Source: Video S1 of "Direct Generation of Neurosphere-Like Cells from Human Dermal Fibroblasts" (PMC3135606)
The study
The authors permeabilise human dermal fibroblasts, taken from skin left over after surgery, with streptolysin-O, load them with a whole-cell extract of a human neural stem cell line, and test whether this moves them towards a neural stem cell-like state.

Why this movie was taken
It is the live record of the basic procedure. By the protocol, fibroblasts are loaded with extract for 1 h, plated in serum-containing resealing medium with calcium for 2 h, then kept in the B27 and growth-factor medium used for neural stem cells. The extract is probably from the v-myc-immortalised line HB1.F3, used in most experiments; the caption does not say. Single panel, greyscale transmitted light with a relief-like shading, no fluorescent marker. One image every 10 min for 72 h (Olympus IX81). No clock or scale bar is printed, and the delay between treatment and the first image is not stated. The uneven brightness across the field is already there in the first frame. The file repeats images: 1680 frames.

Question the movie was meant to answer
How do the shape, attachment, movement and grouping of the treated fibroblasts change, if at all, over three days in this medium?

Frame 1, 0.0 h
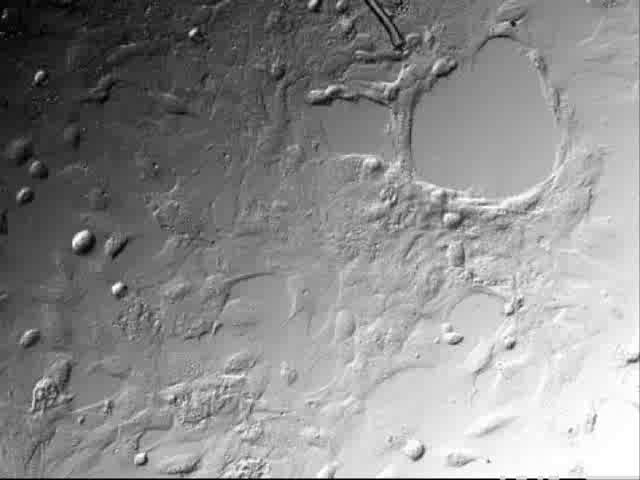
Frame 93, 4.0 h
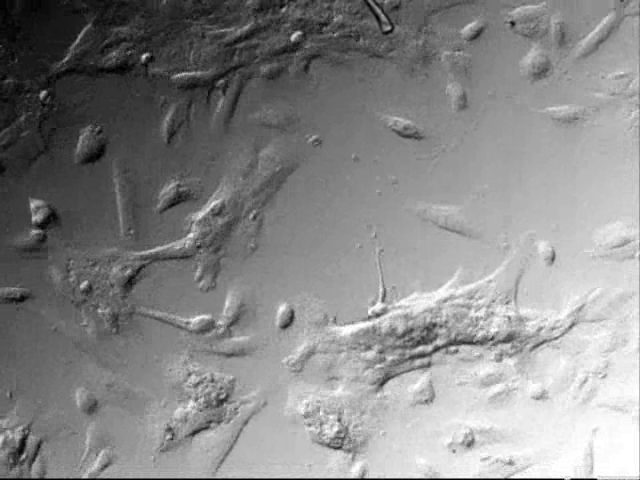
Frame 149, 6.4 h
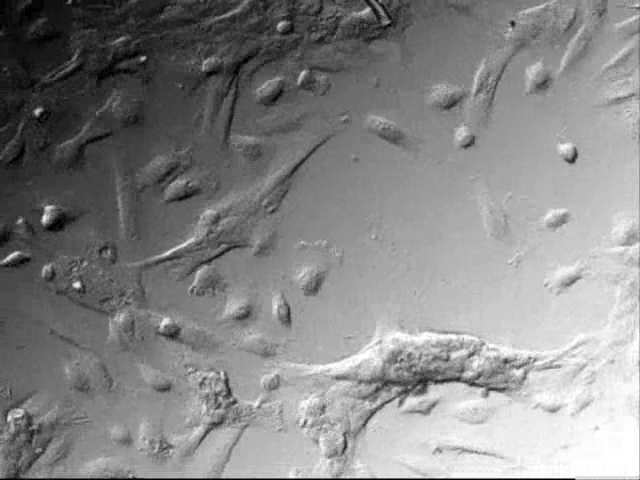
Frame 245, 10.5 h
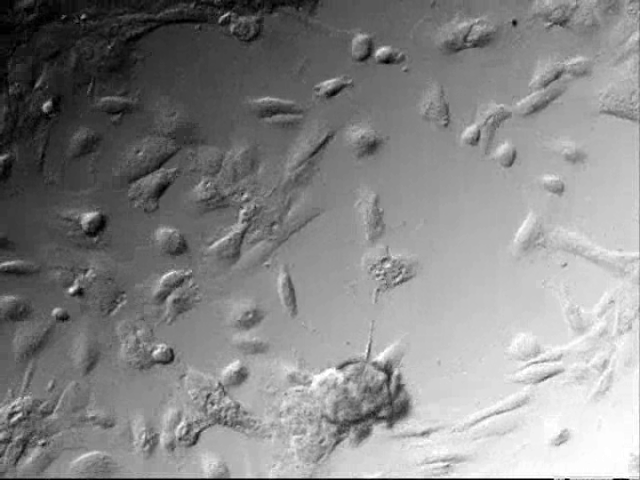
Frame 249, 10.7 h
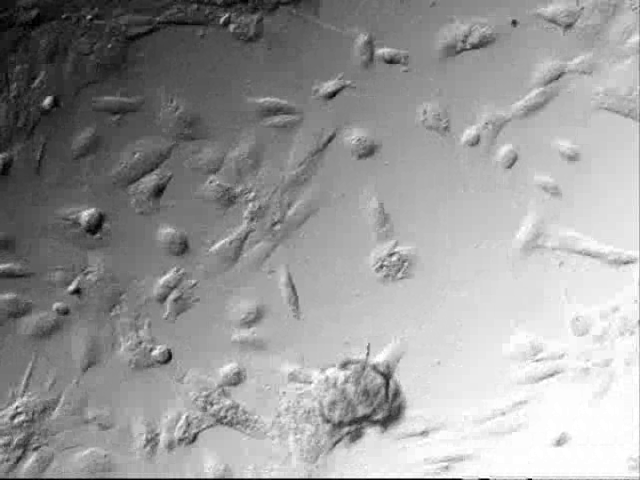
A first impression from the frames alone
The sheet behaves like a tissue that dewets, rewets and dewets again. Frames: the large oval gap, with its smooth thick rim, opens wider instead of closing. The sheet gathers into a cable, rounds up by 12.6-13.2 h, respreads and fuses with a neighbour by 18.9 h, and returns compact by 36.1 h. Established knowledge: a cell sheet can retract into a droplet-like mass when contractile tension exceeds traction on the substrate. Inference: these cells may sit near that balance point, so small changes in adhesion or contractility could switch them between sheet and sphere with no change of cell identity. The temporary return to spreading is the least expected part.

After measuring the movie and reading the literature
Torn fibroblast sheet balls up; respreading not shown
In one movie, part of a sheet of treated skin fibroblasts tears open and ends as one ball, partly in sudden steps, and the reported return to a spread state cannot be confirmed because the mass was joined by a neighbouring clump and was partly out of view.

What cannot be tested comes first. The claim that the ball spread again needs its whole outline and its height. It has neither: from about 14 to 36 h the mass lies on or below the lower border. There is one movie, one aggregate, no control and no measure of force.

The sheet does open rather than heal, in the one large hole present. The clear area grows from 11,096 to 42,716 pixels in half an hour, most of it, by eye, before the second kept frame. The freed edge heaps into a cable. Two compactions follow and both include a sudden step. At 10.1-10.2 h the tails on the right let go and the dark-pixel count goes from 3968 to 5093; at 31.7-32.0 h it goes from 1905 to 4152 over two steps. Release of an anchor is visible only in the first. Neither is wholly sudden: slower changes precede both and follow the second, and a flat flap is drawn in over about three hours after the first.

Between them the reader saw respreading and fusion with a neighbour. The neighbour is real: a granular clump present at 10.3 h joins by about 19 h. The visible width of ball plus clump, read by eye, trends down from 170 pixels at 13.1 h to 117 at 18.6 h and 86 at 36.1 h, with small rises on the way, including 85 to 100 before and at the second step. This does not suggest a spreading mass, but it is measured at a cropped edge, and an automatic width did not back it throughout. Other readings lean the other way: the dark count falls from 4369 to 2081 between 14.2 and 19.6 h, the cap is pale and ragged at 24-31 h, and lamellae extend. Cropping explains part of this; local re-adhesion may explain the rest. Whole-mass rewetting is shown in none of one aggregate, and not excluded.

The best account is tearing under tension, loss of anchors and joining with a neighbour (65%). The shape changes are seen; tension, true fusion and the second anchor failure are inferred. Whether the extract matters is untested here: fibroblast extract made no spheres, yet dense untreated fibroblasts clumped.

The sequence is in print for smooth-muscle sheets, with contractility tests, and similar retraction into coalescing spheres is filmed in serum-free mesenchymal cells. What remains new is the cell type and treatment. The paper calls the movie sphere formation and, in the text read, describes none of these steps; figures S1, S4 and S5 were not opened. For this one ball, collapse of a sheet and joining of clumps are visible; a contribution from division was not counted.

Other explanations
(a) True dewet-rewet-dewet of the whole mass near a balance point. For: dark count 4369 to 2081 (14.2-19.6 h), pale ragged cap at 24-31 h, lamellae. Against: cropping lowers the dark count too; visible width trends down; steep dark right edge persists to about 21.7 h by eye; neighbour joins. Cannot be excluded. 12%.
(b) Mixed: joining plus real re-adhesion of the rim. Same evidence, and it fits the pale rim best. 15%.
(c) Death-driven or medium-driven detachment. Not tested; many cells elsewhere stay attached to 72 h, though textured coverage falls from 0.83 to 0.51, showing general retraction or loss. 5%.
(d) Focus, stage or splice artefact. Neighbours look in place and in focus at 235-238 and 739-745; speck test weak, cumulative -11 px unresolved. 3%.
(e) Extract-driven change of identity. This concerns the cause behind any of the above, not a separate shape history. For: HDF-extract cultures made no spheres. Against necessity: dense untreated HDF clumped. No control movie; untested.
(f) A fluid disturbance as trigger of the first tear: possible, untested.

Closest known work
Nearest: PMC10008632 (opened by passages). Same: contractility opens a hole in a sheet (brittle fracture, in phases of 5-10 min), then active dewetting, rounding and coalescence; blebbistatin slows or blocks it. Differs: smooth muscle on fibronectin-coated glass, no extract. Left as new here: only the cell type and treatment (extract-loaded human dermal fibroblasts in B27 medium), in one movie and one aggregate, without a control.
PMC7081039 (opened): human MSCs in serum-free E8 on ordinary plastic form a net, retract into spheres, detach and coalesce, filmed live. Differs: cell type; no tearing analysis in the passages read.
PMC6815607 (opened): MSC spheroids coalesce from day 3 to 6; they reattach and spread after return to serum medium, not spontaneously.
PMC8786814 (opened): theory of contraction against traction and a size-dependent spread/retract switch.
PMC6525826, PMC8460903 (opened): spheroids on low-adhesion or soft surfaces; weaker matches.
PMC3724772 (listing only): contraction of a human skin fibroblast monolayer; not opened.

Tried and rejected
My earlier statement that the combined width never rises was wrong and is withdrawn: it rises slightly at frames 385-409 (127 to 130) and 649-745 (85 to 100). Texture outlines flooded into neighbours. Automatic widths merged with other cells; they rise early and at 505-553 and so do not support the eye readings there. Dark-pixel totals over 14-31 h are confounded by cropping and used only for abrupt steps. Hole area after about 5.7 h is unusable because cells cross the gap. Stage drift: mean shift small, cumulative -11 px vertical unresolved. Not run: area of the hole at frame 4, other clumps as internal comparisons, division counts.

